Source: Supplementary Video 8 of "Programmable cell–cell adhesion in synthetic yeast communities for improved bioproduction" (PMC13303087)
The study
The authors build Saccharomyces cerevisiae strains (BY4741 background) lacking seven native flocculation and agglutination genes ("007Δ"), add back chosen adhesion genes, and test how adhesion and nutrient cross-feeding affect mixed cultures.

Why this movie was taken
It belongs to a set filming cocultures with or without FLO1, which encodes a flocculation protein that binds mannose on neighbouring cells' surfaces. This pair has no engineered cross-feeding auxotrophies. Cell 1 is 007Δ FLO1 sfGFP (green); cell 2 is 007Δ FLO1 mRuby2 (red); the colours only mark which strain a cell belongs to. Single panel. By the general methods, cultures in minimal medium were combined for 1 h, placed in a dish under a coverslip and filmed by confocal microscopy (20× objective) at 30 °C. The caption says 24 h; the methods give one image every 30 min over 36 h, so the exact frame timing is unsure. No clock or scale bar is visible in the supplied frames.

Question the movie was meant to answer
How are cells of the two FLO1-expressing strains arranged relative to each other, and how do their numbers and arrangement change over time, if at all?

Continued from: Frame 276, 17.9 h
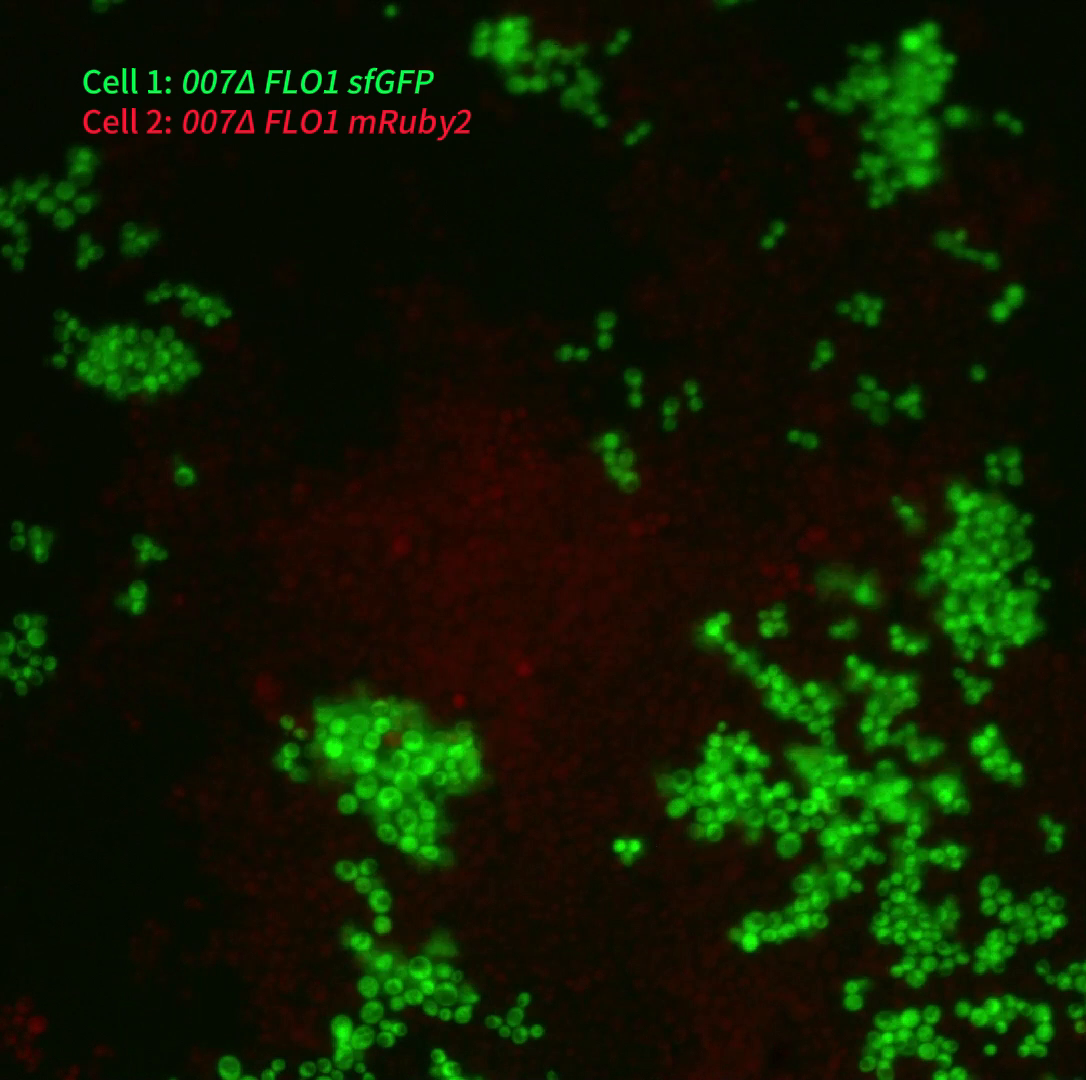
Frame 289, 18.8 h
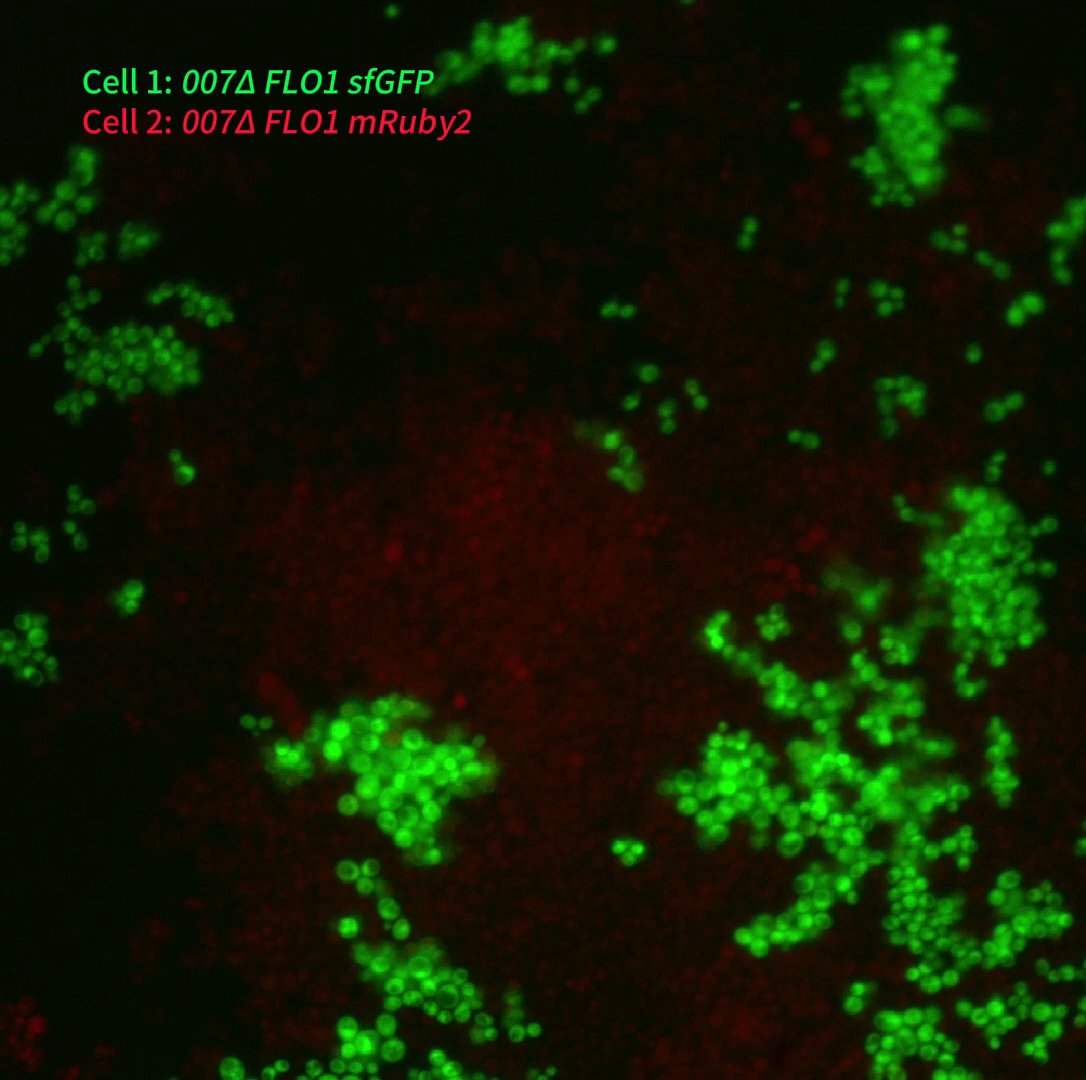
The sfGFP network is gaining bridges between its lobes while older families loosen, nearly all in one step between 18.4 and 18.5 h. Its upper arms close onto the middle, and a hazy strand of cells now reaches from the top of the network toward the large family right of the carpet. The haze suggests this link lies partly above or below the focal plane, so firm binding is unproven. Budding plus shifted neighbours probably fill these gaps, with Flo1 holding walls that touch.

Cohesion is not uniform. The compact family at the far left opens into a looser patch with cells trailing off its side, so density alone does not secure a family. The topmost family loses its trailing arm, and a new group appears at the right edge, probably by drift.

The family around the enclosed mRuby2 cell joins its left-hand satellite. That mRuby2 cell keeps its own signal and remains a single spot, although overlapping sfGFP neighbours partly mask it. The carpet's core still lacks sfGFP groups, so the new joins remain same-strain.

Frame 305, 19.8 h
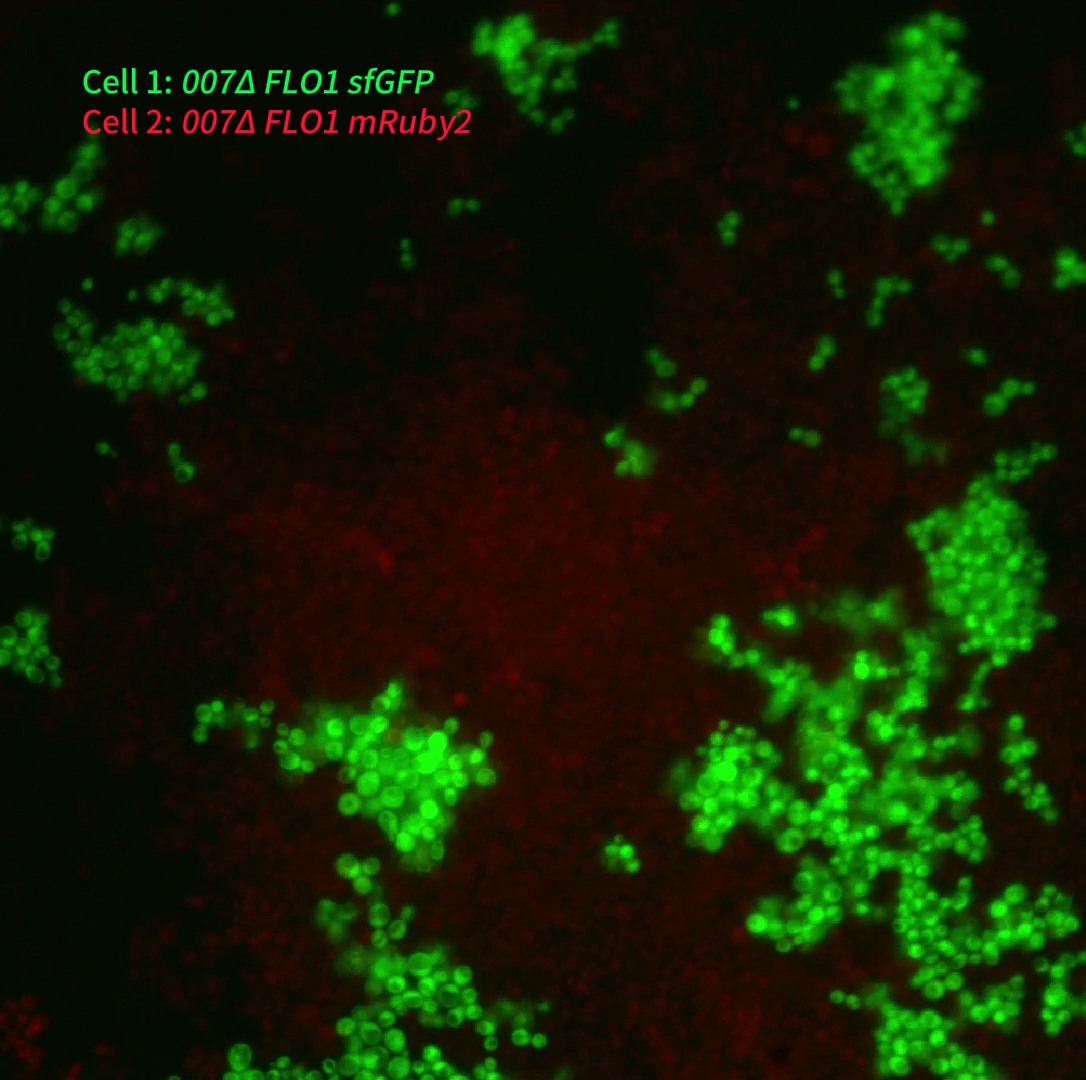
The sfGFP network is filling in from within, in two steps just before 19.0 h and 19.3 h; later frames repeat the second image. Its central gaps narrow as lobes thicken, probably through budding plus nearby cells caught by Flo1. Its upper right arm sharpens and now runs close beneath the family right of the carpet. The hazy strand no longer reaches that family, so the link I described was probably overlap or a weak contact.

Cohesion also recovers elsewhere. The loosened far-left family gathers its trailing cells, and separate pairs at the carpet's upper edge line up as a short chain, while two small groups at the far left vanish. Loosening is therefore reversible, as expected if cells meet repeatedly and rebind.

The family around the enclosed mRuby2 cell gains a chain on its left. That cell is still visible and single. Above the carpet a patch loses its mRuby2 signal, perhaps because cells drifted or defocused. sfGFP still does not enter the core.

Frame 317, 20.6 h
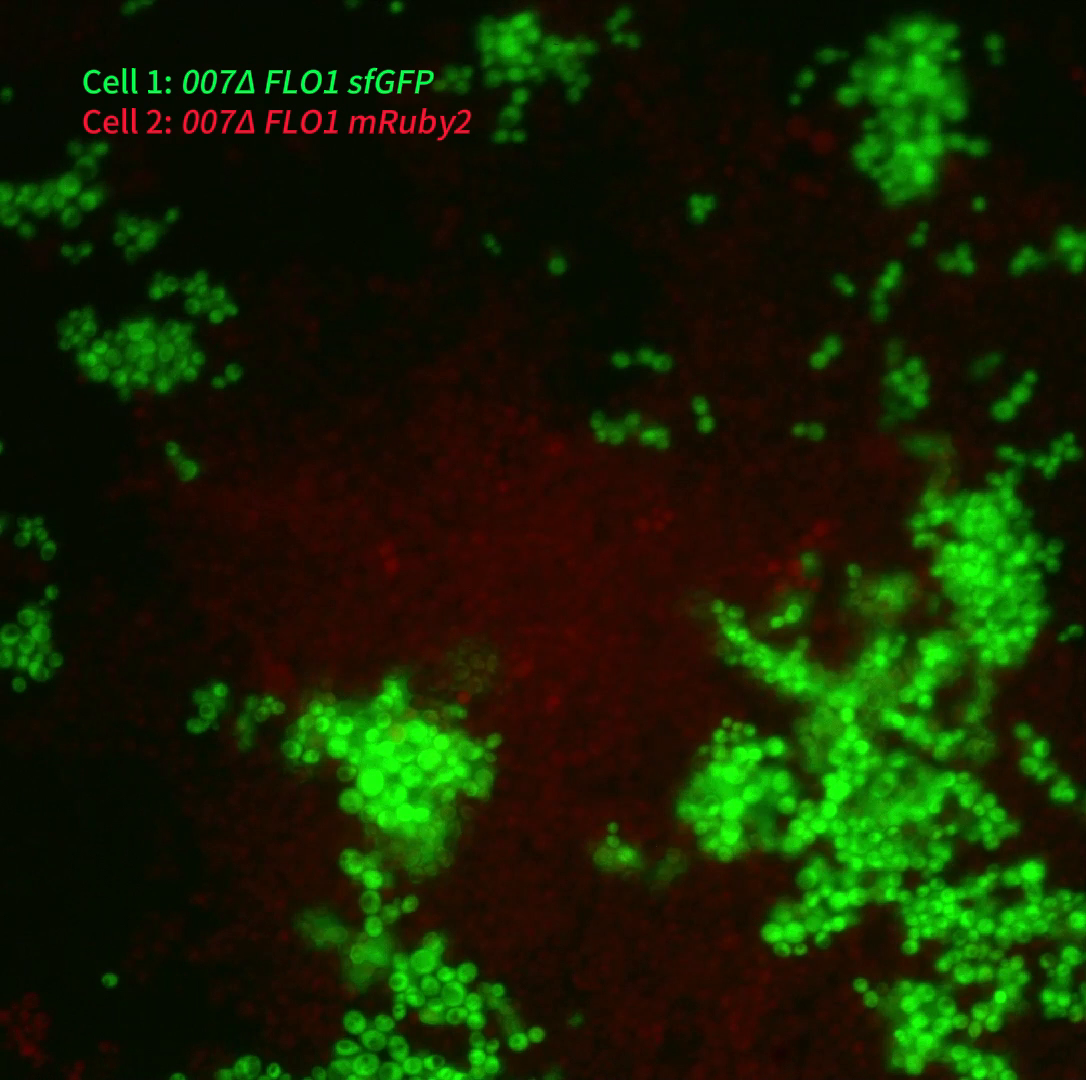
The sfGFP network is packing its interior and building upward, in two steps just after 19.8 h and 20.2 h. Cells close gaps in the middle, the left raft nearly joins it, and the upper left arm becomes a straight, continuous strand, probably through budding plus captured neighbours held by Flo1. Rearrangement also costs contacts: a cleft opens below the middle, where a column of cells had led into the lower right lobe.

Hazy cells appear at the lower edge of the family around the enclosed mRuby2 cell and beside several smaller groups, while nearby cells stay sharp. That favours stacking over a general focus shift. This family's left chain splits into two clusters, and the enclosed cell remains single.

Cross-strain contact is still local. A few sfGFP cells now sit against bright mRuby2 cells above the network, and a faint sfGFP group overlaps the mRuby2 carpet's lower part, perhaps lying over it instead of entering it.

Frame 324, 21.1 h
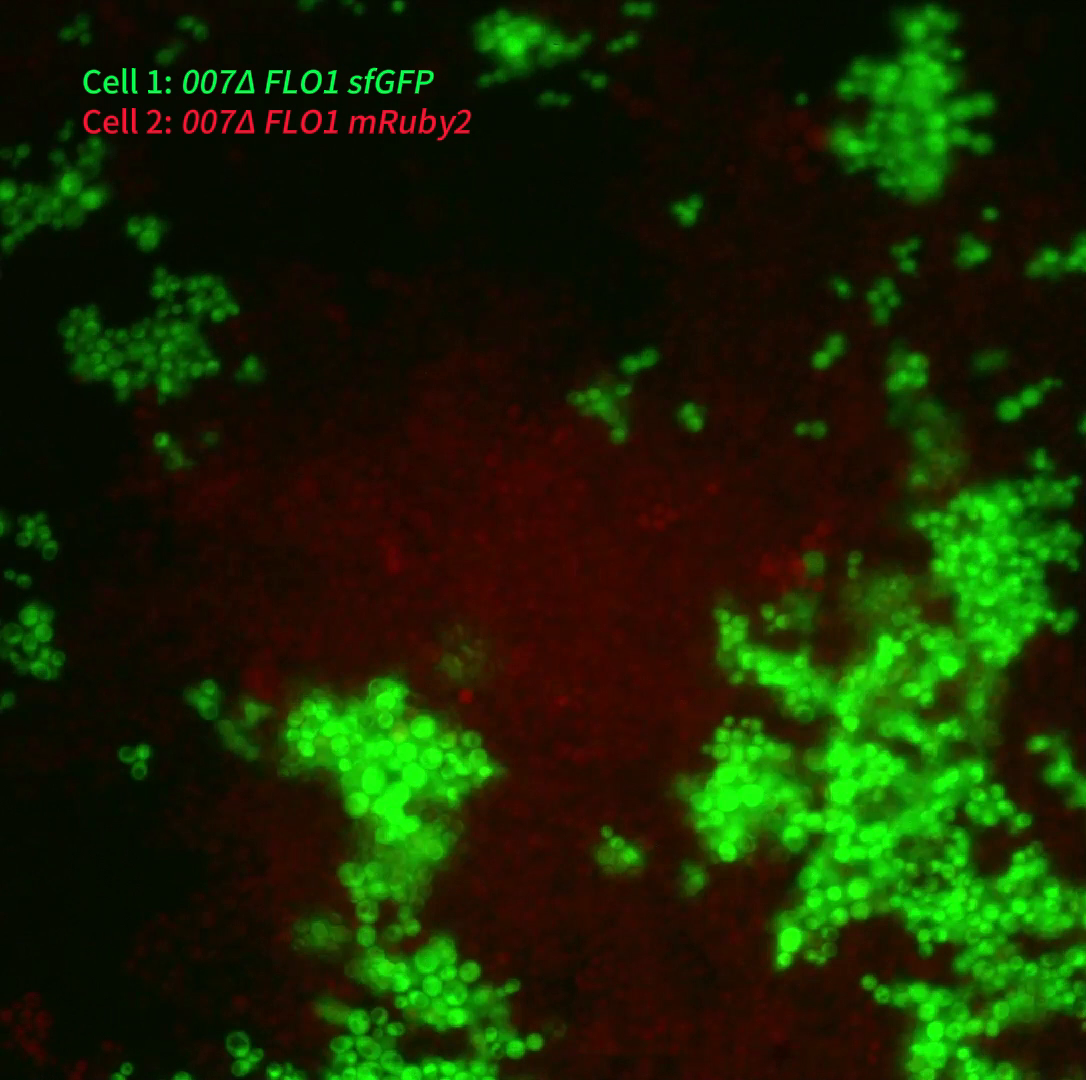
The sfGFP network is knitting its lobes together, in one step just after 20.6 h and another just before 21.1 h. Cells first refill the cleft below the middle, so that break was temporary, and the left raft meets the central mass. Lobes then thicken and brighten, and gaps shrink, probably because daughters fill spaces and neighbours shift and rebind through Flo1. Overlapping cell layers may add to the brightness.

Older families join the same way. At the far left, two groups merge with the family below into one curved patch. The family around the enclosed mRuby2 cell extends downward until its hazy base overlaps the lower family, suggesting stacked cells, with binding unproven. Above the family right of the carpet, a hazy column likewise nearly reaches a small group.

Small groups still relocate on open ground. A few sfGFP cells stay beside bright mRuby2 cells above the network, consistent with cross-strain adhesion, but the carpet's core remains almost free of sfGFP.

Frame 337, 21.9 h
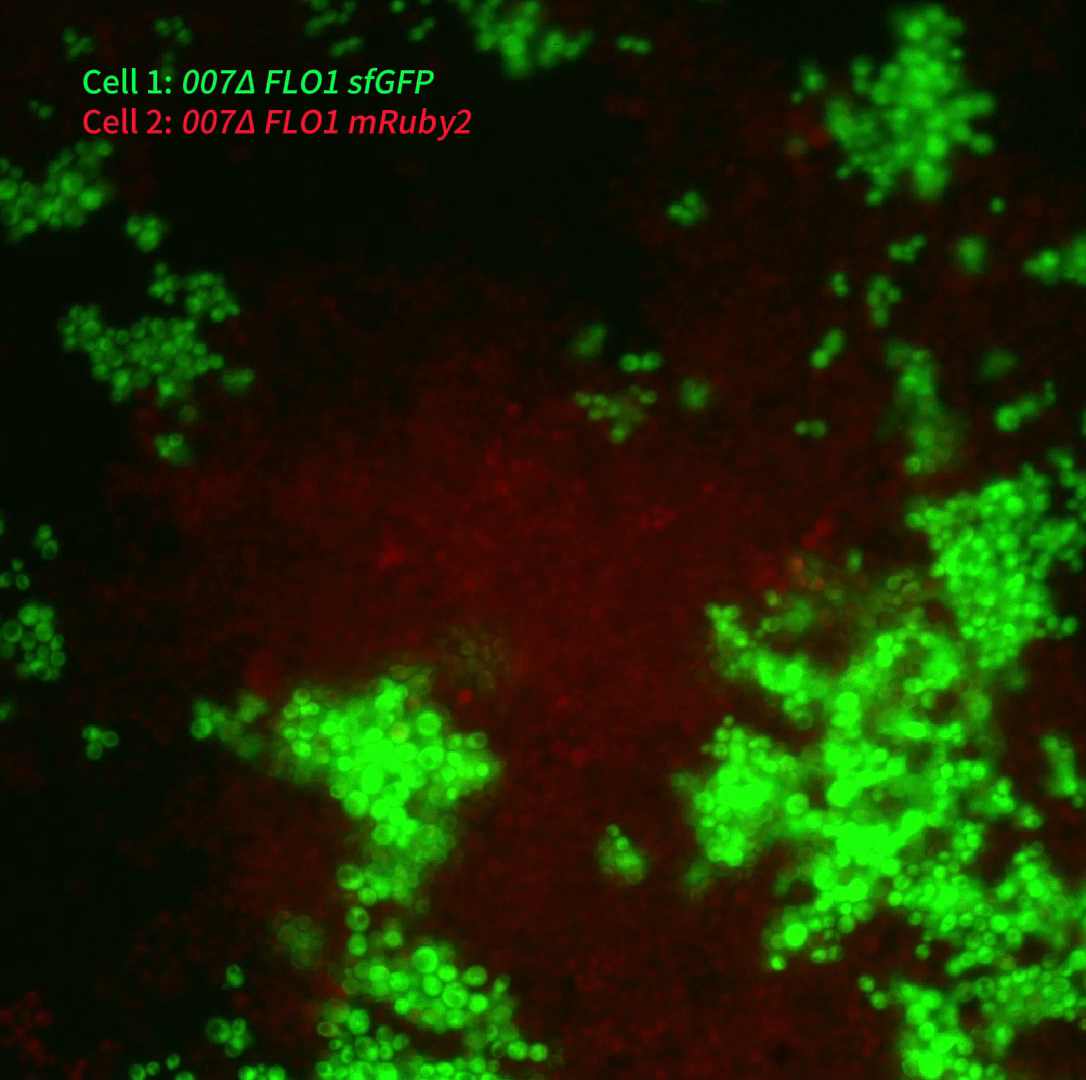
The sfGFP network is packing its centre more densely, in one step between 21.5 and 21.7 h. Cells that formed separate lobes now merge into a very bright mass, and the remaining gaps there shrink. Budding probably adds cells, but the sudden brightening also suggests that layers shifted over one another, with Flo1 holding walls that meet.

Cross-strain contact becomes closer at the network's upper edge. The formerly hazy sfGFP patch resolves into individual cells, and one spot beside the bright mRuby2 cells now carries both signals. Since each strain makes only one marker, this is probably overlap of two cells, consistent with adhesion but not proof of it.

Older joins weaken: only a few cells now bridge the family around the enclosed mRuby2 cell and the family below, so their earlier overlap was not a firm merger. That upper family instead connects with its left satellites. The far-left patch thins at its upper link, while the column above the family right of the carpet meets its neighbouring group. The carpet's core remains almost free of sfGFP.

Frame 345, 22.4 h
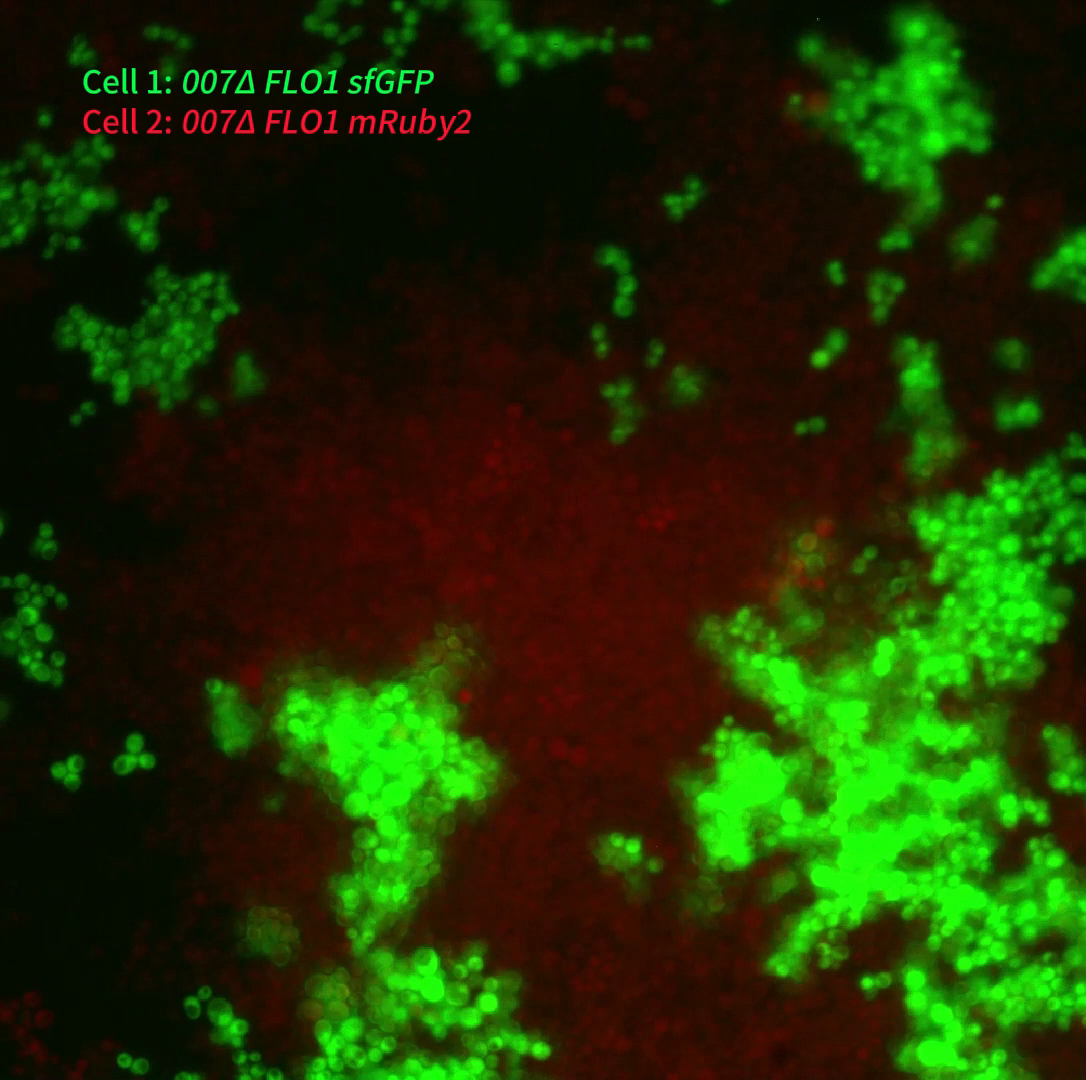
The sfGFP network is now joining its largest neighbour while its core keeps filling, in one step just after 21.9 h and another just before 22.4 h. The first step fuses bright lobes in the centre and left raft. In the second, cells close much of the gap to the family right of the mRuby2 carpet, giving a broad junction where there had been a narrow, hazy contact. Budding and shifting layers probably both contribute, with Flo1 able to hold walls that meet, though stacked cells could also look joined.

The family around the enclosed mRuby2 cell thickens its bridge to the family below, so the weakening I described was temporary, and its left satellite separates again. A faint sfGFP group once over the carpet now adjoins this family's top.

Above the network, overlapping sfGFP and mRuby2 cells remain together as they shift slightly, which modestly favours cross-strain adhesion. Mixing stays at such margins: the carpet's core still lacks sfGFP groups.

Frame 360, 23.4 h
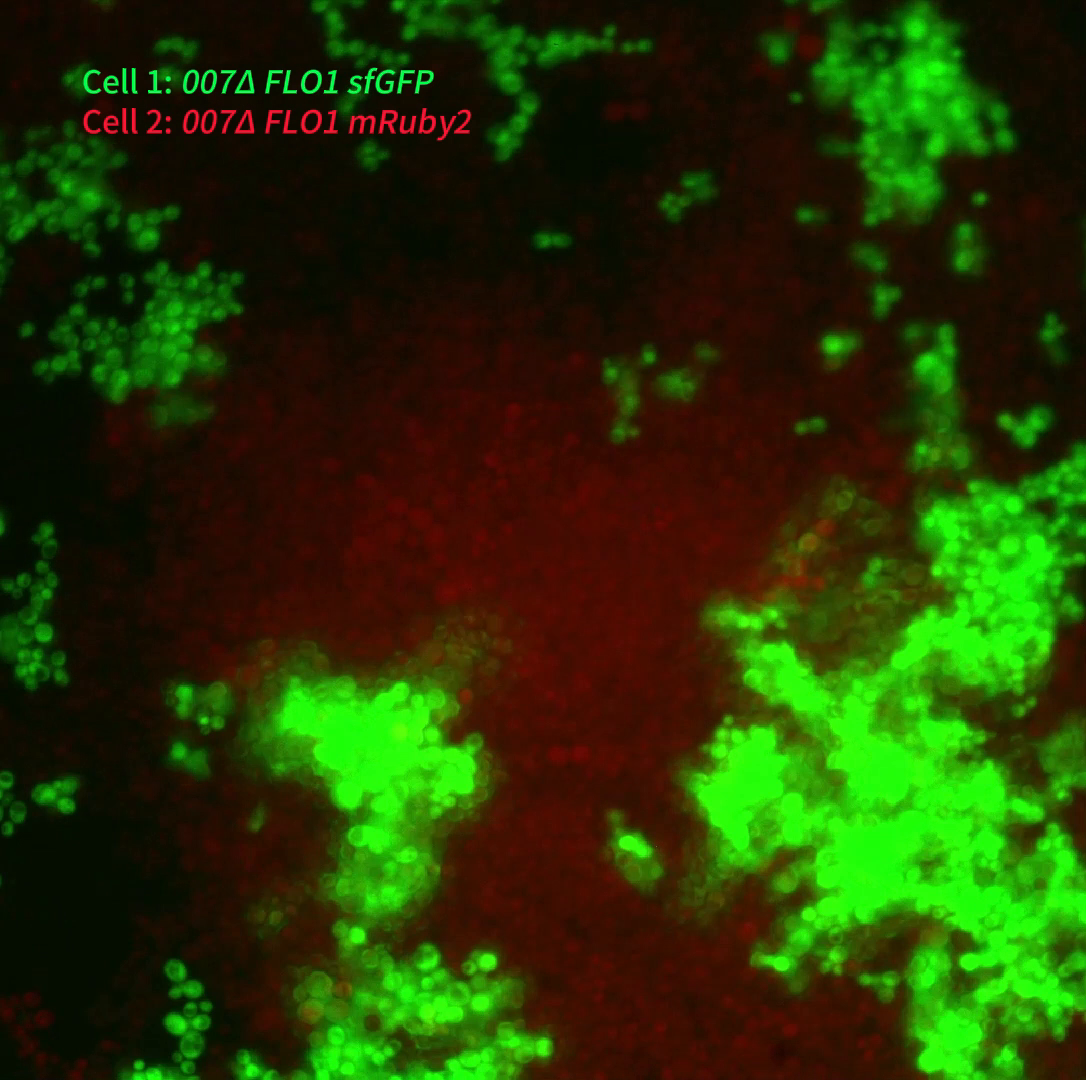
The sfGFP network is now one continuous mass with its largest neighbour, built in one step just after 23.0 h and another just before 23.4 h. The junction to the family right of the mRuby2 carpet condenses into a solid arm, while a notch opens on its outer side, so some cells there probably shifted inward. The central lobes fuse, probably through budding, stacking and Flo1 holding walls that meet, but saturated signal there now prevents cell counting.

A faint sfGFP layer spreads between the network's upper arms, up to the bright mRuby2 cells. Those cells stay beside sfGFP neighbours as the patch lengthens, again consistent with cross-strain adhesion at this margin.

Cohesion still varies. The far-left patch loosens at its edges, and the bridge below the family around the enclosed mRuby2 cell becomes dimmer and narrower, so that join again looks weak. A hazy satellite on its left is replaced by two small groups. The carpet's core still lacks sfGFP groups.

